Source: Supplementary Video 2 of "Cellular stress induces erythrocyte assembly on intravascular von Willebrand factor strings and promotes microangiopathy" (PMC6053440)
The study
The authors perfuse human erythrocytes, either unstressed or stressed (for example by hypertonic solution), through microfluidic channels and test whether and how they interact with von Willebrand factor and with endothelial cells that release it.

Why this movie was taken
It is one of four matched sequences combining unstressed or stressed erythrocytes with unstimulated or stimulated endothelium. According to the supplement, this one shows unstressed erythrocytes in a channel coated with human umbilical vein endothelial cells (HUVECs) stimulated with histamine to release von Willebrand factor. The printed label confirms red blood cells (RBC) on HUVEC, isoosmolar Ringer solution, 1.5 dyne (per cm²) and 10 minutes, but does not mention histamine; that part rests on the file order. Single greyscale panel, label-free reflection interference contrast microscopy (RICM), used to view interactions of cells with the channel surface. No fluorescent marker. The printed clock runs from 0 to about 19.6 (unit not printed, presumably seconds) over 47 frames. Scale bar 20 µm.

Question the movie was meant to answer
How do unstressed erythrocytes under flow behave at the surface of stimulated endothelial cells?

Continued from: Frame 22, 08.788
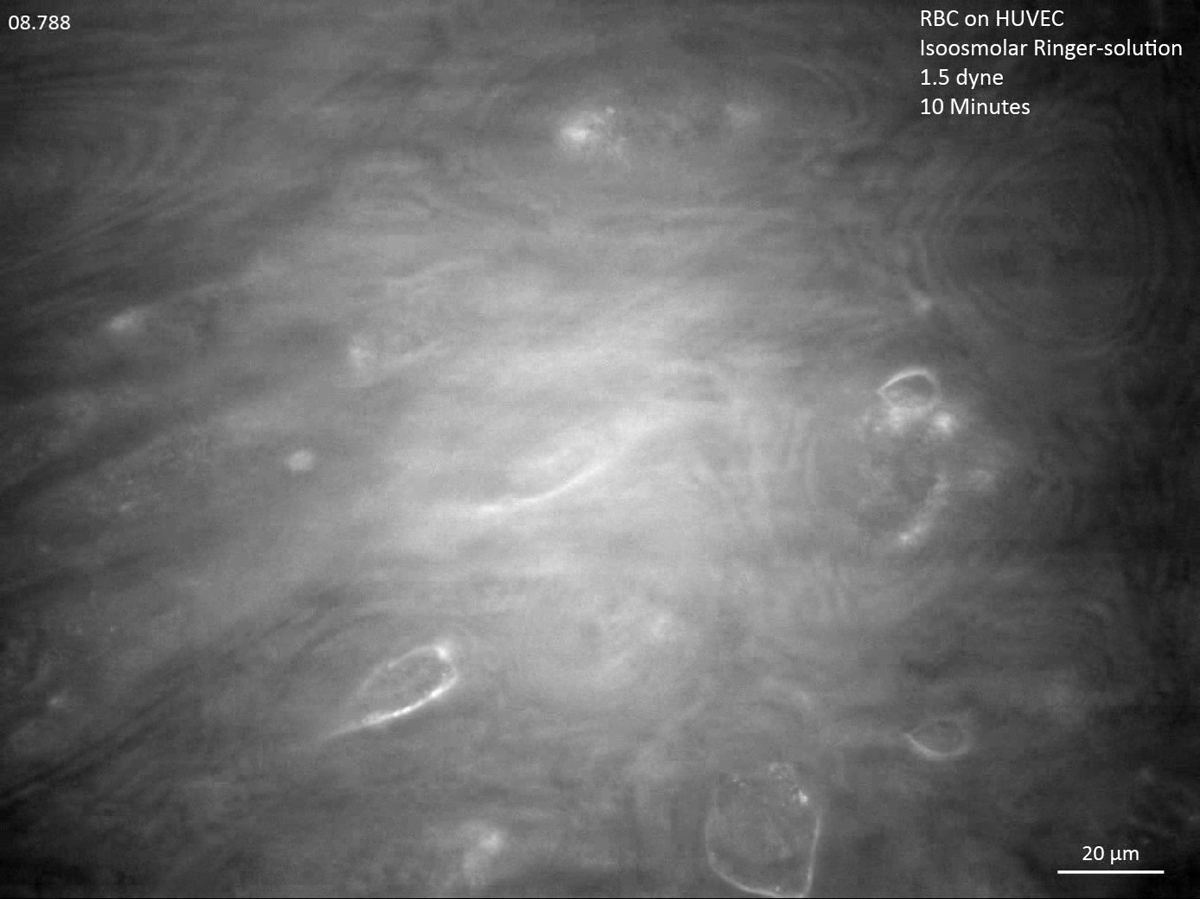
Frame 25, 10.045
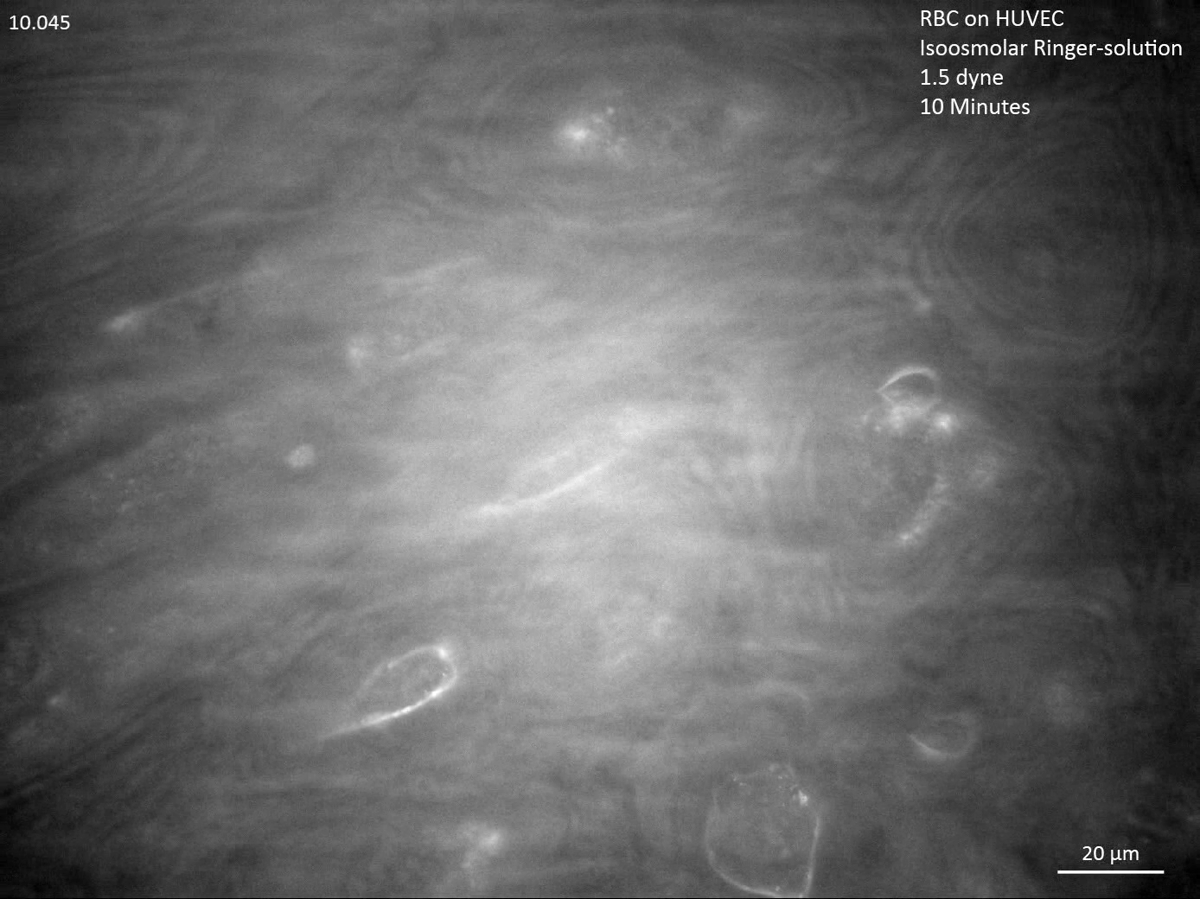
The probable captured erythrocyte is still held at the endothelial surface, now for about 2.9 s since it was first seen, and its hold yields only slowly. The teardrop outline stays closed through clock 09.225, 09.635 and 10.045. Its lower margin is the brighter throughout, and its upper margin varies from sample to sample without a lasting loss, as membrane fluctuation or changing traffic overhead would produce. Its point has slid about 1.7 µm along the streaks since 07.135, with the opposite end moving by a similar amount or less. That suits a tether or membrane that gives gradually under drag, or occasional replacement of bonds, and is too little to call rolling.

A soft patch about 8 µm across, some 20 µm from this cell, has been in the same place since the start of the movie and is therefore more likely an endothelial feature than a slowed erythrocyte. The remaining erythrocytes stream past, and the endothelial margins show no retraction, so capture remains exceptional and its molecular tether unproven.

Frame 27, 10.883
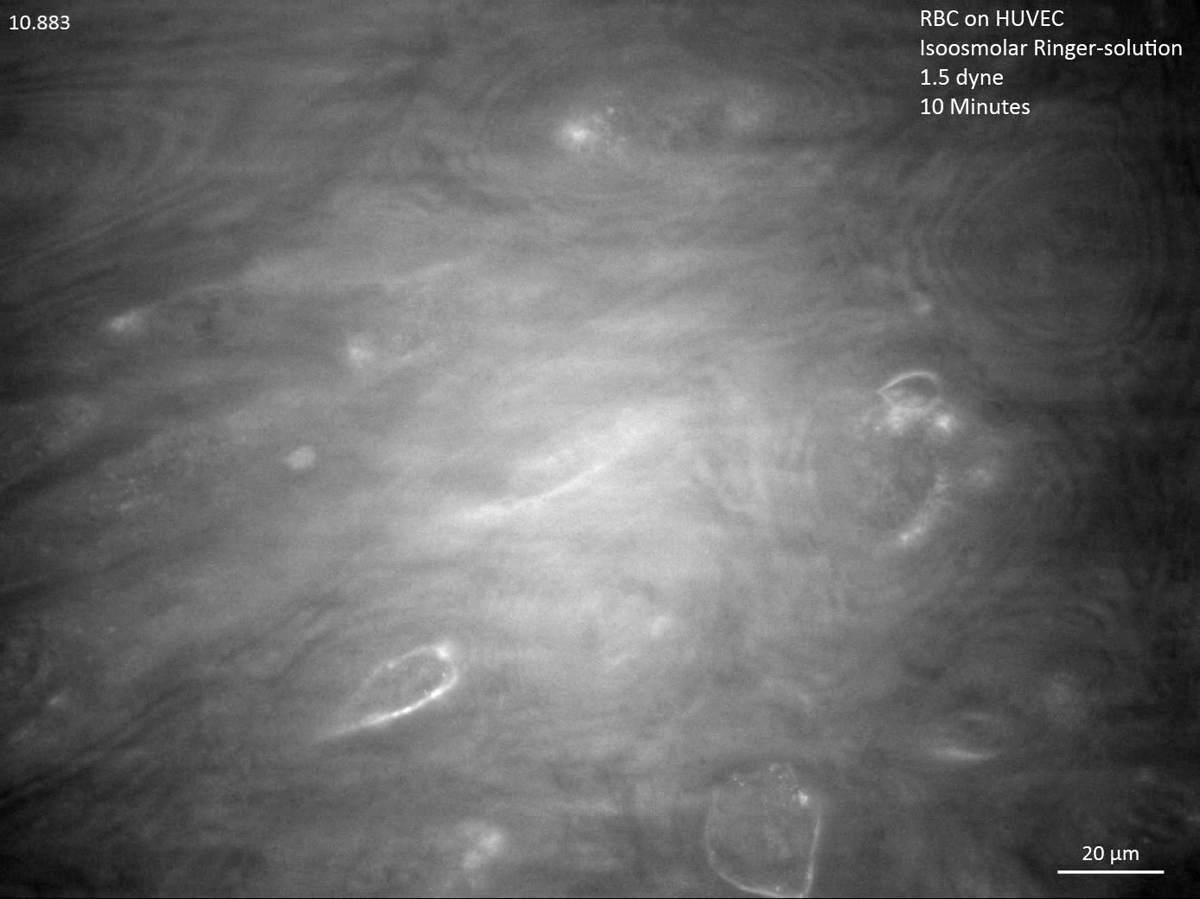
The probable captured erythrocyte is losing its hold. It is still closed and pointed at about the same site at 10.478, some 3.3 s after it was first seen. By 10.883 its outline lies roughly 4 µm farther along the streaks, away from its former pointed end. The point is gone, and what remains is a line about 12 µm long beneath a faint upper arc. Loss of the point suggests that the upstream attachment has failed. The margins lying along the streaks persist while those across them fade, which is how a cell just beginning to move would look if it travelled during the exposure. Alternatively, a stretched tether or a remaining contact still restrains a tilted membrane. One sample cannot separate these, and replacement by a second cell cannot be excluded.

The shift suggests that the pointed end faced upstream, as expected for a tether there, but one step does not establish rolling or identify von Willebrand factor. The nearby soft patch stays in place as before. The monolayer shows no retraction, and no second capture is evident.

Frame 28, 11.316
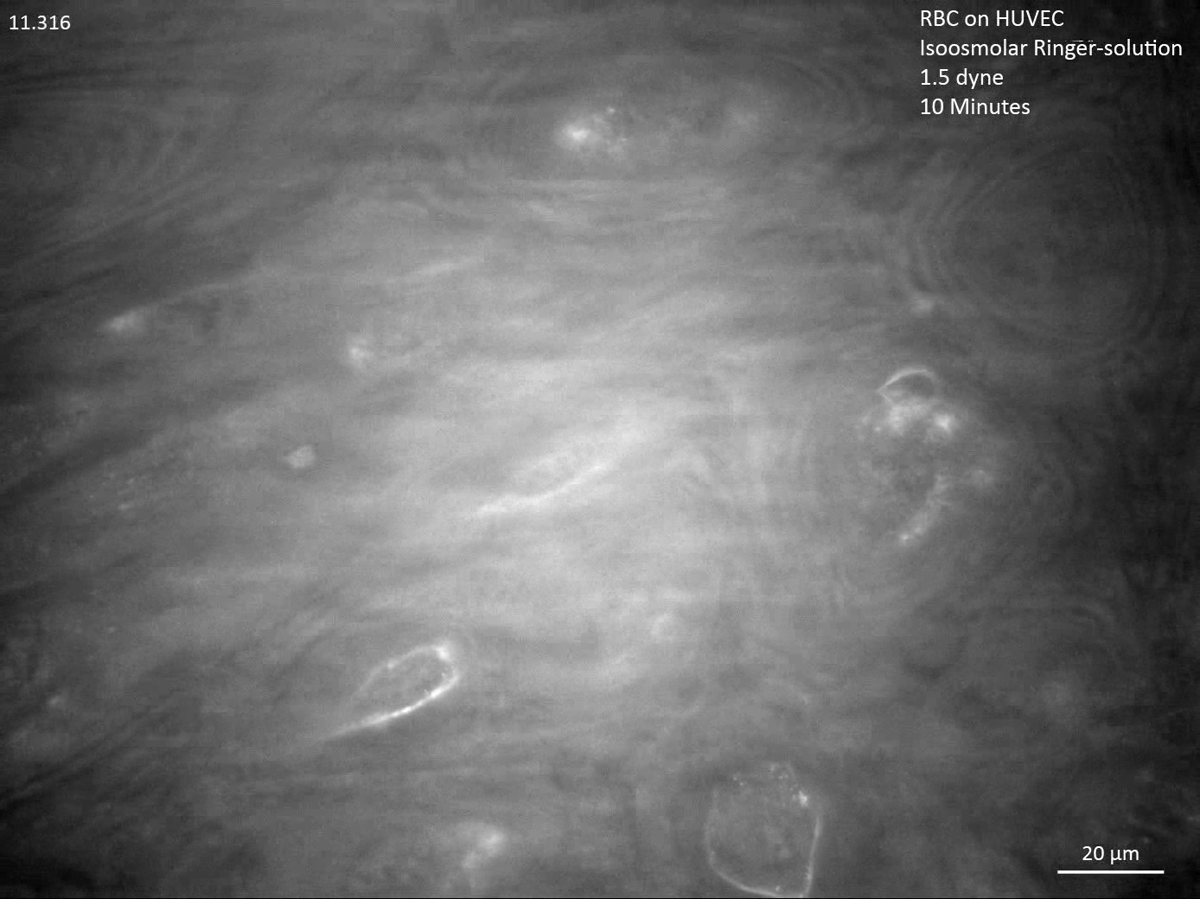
The probable captured erythrocyte has let go. Its lower line and faint upper arc, still present at 10.883, are gone at 11.316, leaving its site empty. It kept its pointed, closed form for at least 3.3 s, so the final loss was quick: intact at 10.478, point lost and shifted about 4 µm at 10.883, gone by 11.316. That suits a small upstream contact that held until its last bonds failed, with only a slow slide of under 2 µm beforehand.

At this shear, drag on a held erythrocyte should be roughly tens of piconewtons, so a handful of weak bonds could hold it for seconds and then fail; that is inference, and it does not identify von Willebrand factor. Masking by passing cells is unlikely, because the nearby soft patch remains visible.

About 45 µm farther along the streaks, cut by the edge of the view, a faint curved rim around a darker interior now appears. It could be the released cell touching down again or another cell slowing; its outline is too incomplete to tell. The endothelial margins stay in place, so capture so far looks rare and reversible.

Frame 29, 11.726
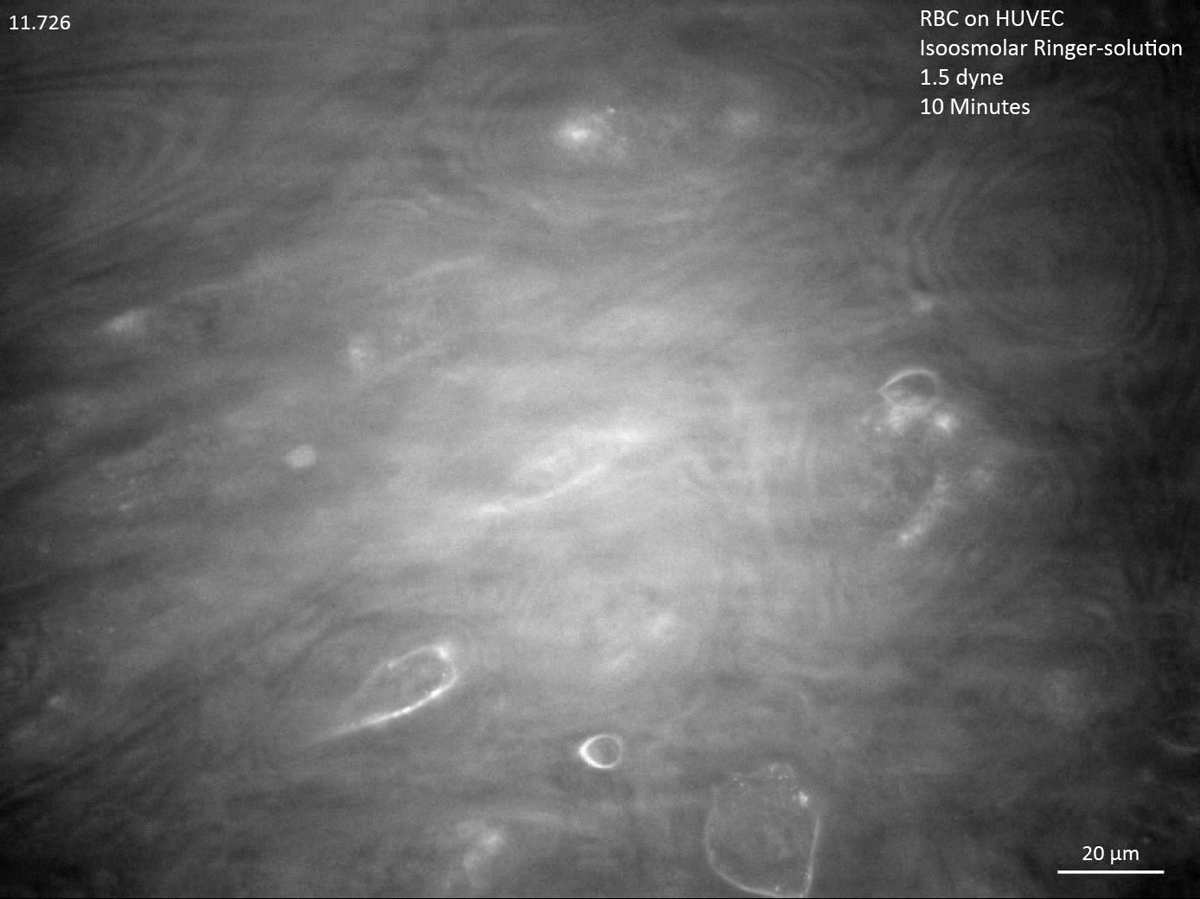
A second erythrocyte has probably stopped at the endothelial surface. A sharp, closed outline, about 8 by 6 µm, now lies between the tapered loop and the large rounded endothelial outline, at a different site from the first candidate and where nothing comparable was visible 0.4 s earlier. Endothelium could hardly build such a structure that quickly, and a freely flowing cell would probably blur, so this one is likely stationary or very slow and close to the surface. A single sample cannot yet separate a pause from adhesion.

Its rim is brightest and narrowest at one end, as expected if shear draws a soft membrane away from a small anchoring site. The faint rim at the edge of the view has also become clear: a partial teardrop about 8 µm high, in nearly the same place as 0.4 s ago and pointed toward the same side. It is therefore probably another brief capture, perhaps of the cell released earlier. The arc-edged body narrows that way too, which strengthens the case that it is a held erythrocyte. Von Willebrand factor remains only one possible tether.

Erythrocytes elsewhere keep streaming past, and the endothelial margins do not retract.

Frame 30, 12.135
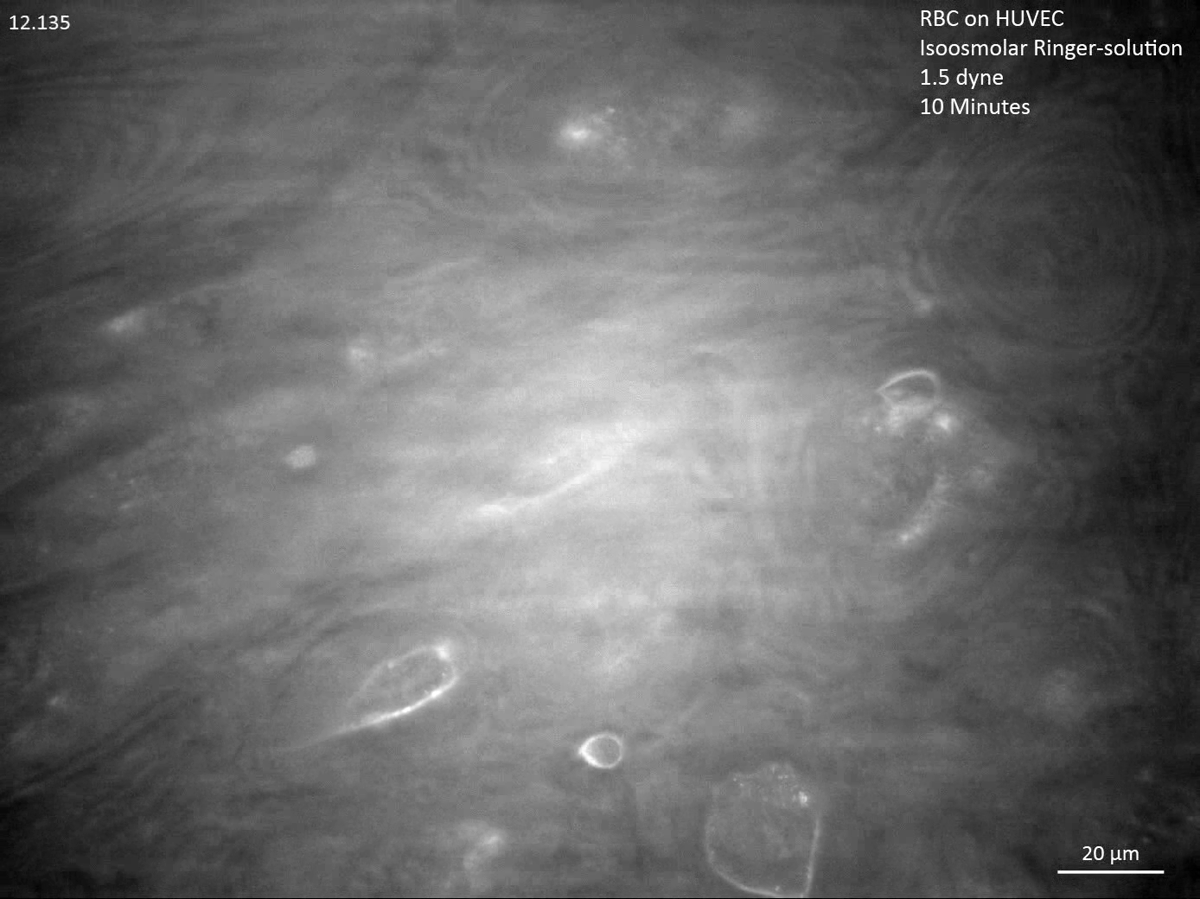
The second erythrocyte is still held at the endothelial surface, so it has made at least a short-lived attachment. Its closed outline, about 8 by 6 µm, has stayed within about 1 µm of its place for 0.4 s, whereas a free cell near the wall would have moved tens of micrometres or more. It has not visibly rolled or crept.

The narrow end now looks slightly more pointed while the opposite end stays round. That fits drag pulling a soft membrane against a small anchor, though the change is close to frame-to-frame variation. The rim is sharper and more evenly closed than the first candidate's, so this cell may lie closer to the endothelium or nearer best focus. The partial teardrop at the edge of the view is gone, so that capture lasted between about 0.4 and 1.3 s at most. The arc-edged body keeps its point on the same side, consistent with a shared upstream direction.

Neither the anchor nor von Willebrand factor can be identified here. Other erythrocytes keep streaming past, and the endothelial margins hold their positions.

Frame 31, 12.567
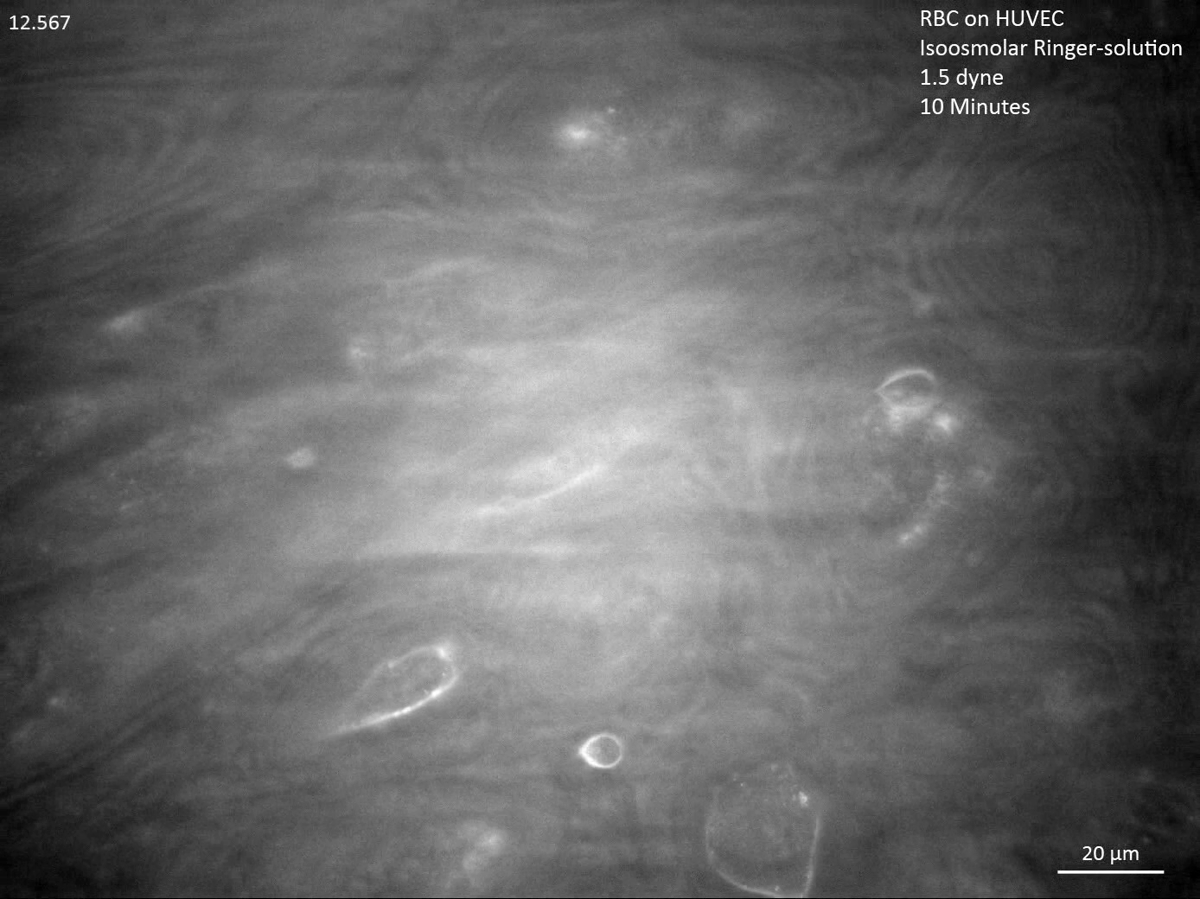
The second erythrocyte remains held at the endothelial surface, now for at least 0.84 s since clock 11.726, with no measurable slip. Its closed outline and brighter, narrow end look the same as 0.4 s ago, so the slight sharpening I noted then was probably only frame-to-frame variation. In other work, a deformed healthy erythrocyte recovers with a time constant of about 0.1-0.3 s (PMC8303182). A constant shape over this longer interval therefore suggests that drag and anchoring are in balance, with no sign yet of slipping. Still, the first candidate was held for at least 3.3 s before it let go, so this is too early to call firm adhesion.

Other erythrocytes keep streaming past: a new straight band lies below the central endothelial ridge, and the glow at the ridge's lower-left end has dimmed while the ridge itself stays in place. The endothelial margins show no retraction, and no further capture is evident.

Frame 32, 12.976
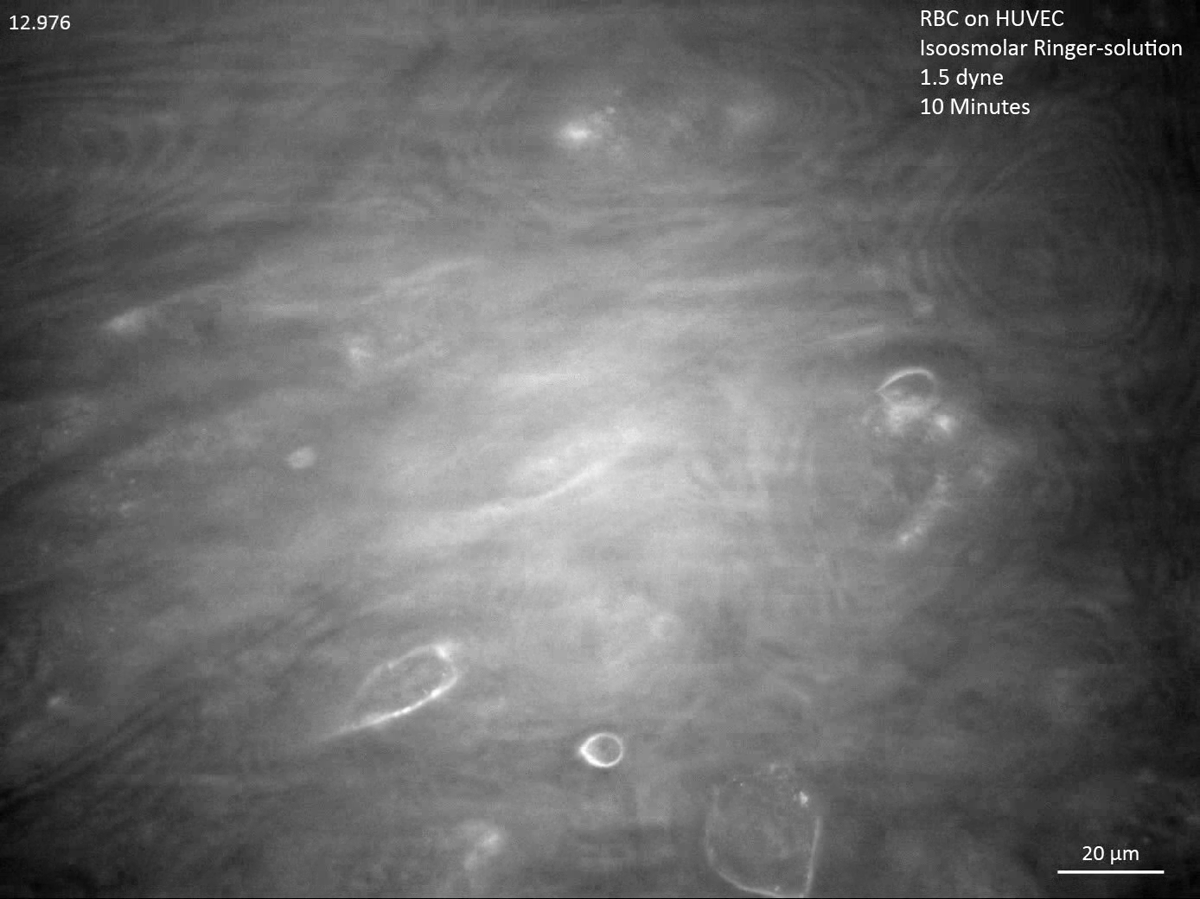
The second erythrocyte is still held at the endothelial surface, now for at least 1.25 s since clock 11.726, with no measurable slip, rolling or change in its closed outline. Its rim remains complete and its narrow end keeps the same direction, so neither the loss of the point nor the several-micrometre shift that marked the first candidate's release has begun. The attachment is carrying the drag for now, but this is still shorter than that cell's hold of at least 3.3 s, and the tether remains unidentified.

The other erythrocytes keep streaming past. The straight band below the central ridge has gone within 0.4 s, which confirms it as passing material, and the glow at the ridge's lower-left end has returned over an unmoved endothelial margin. A faint streak about 10 µm long appears just above the arc-edged body. It is probably a cell in transit, as a single sample gives no evidence of capture. The arc-edged body and the endothelial outlines hold their places.

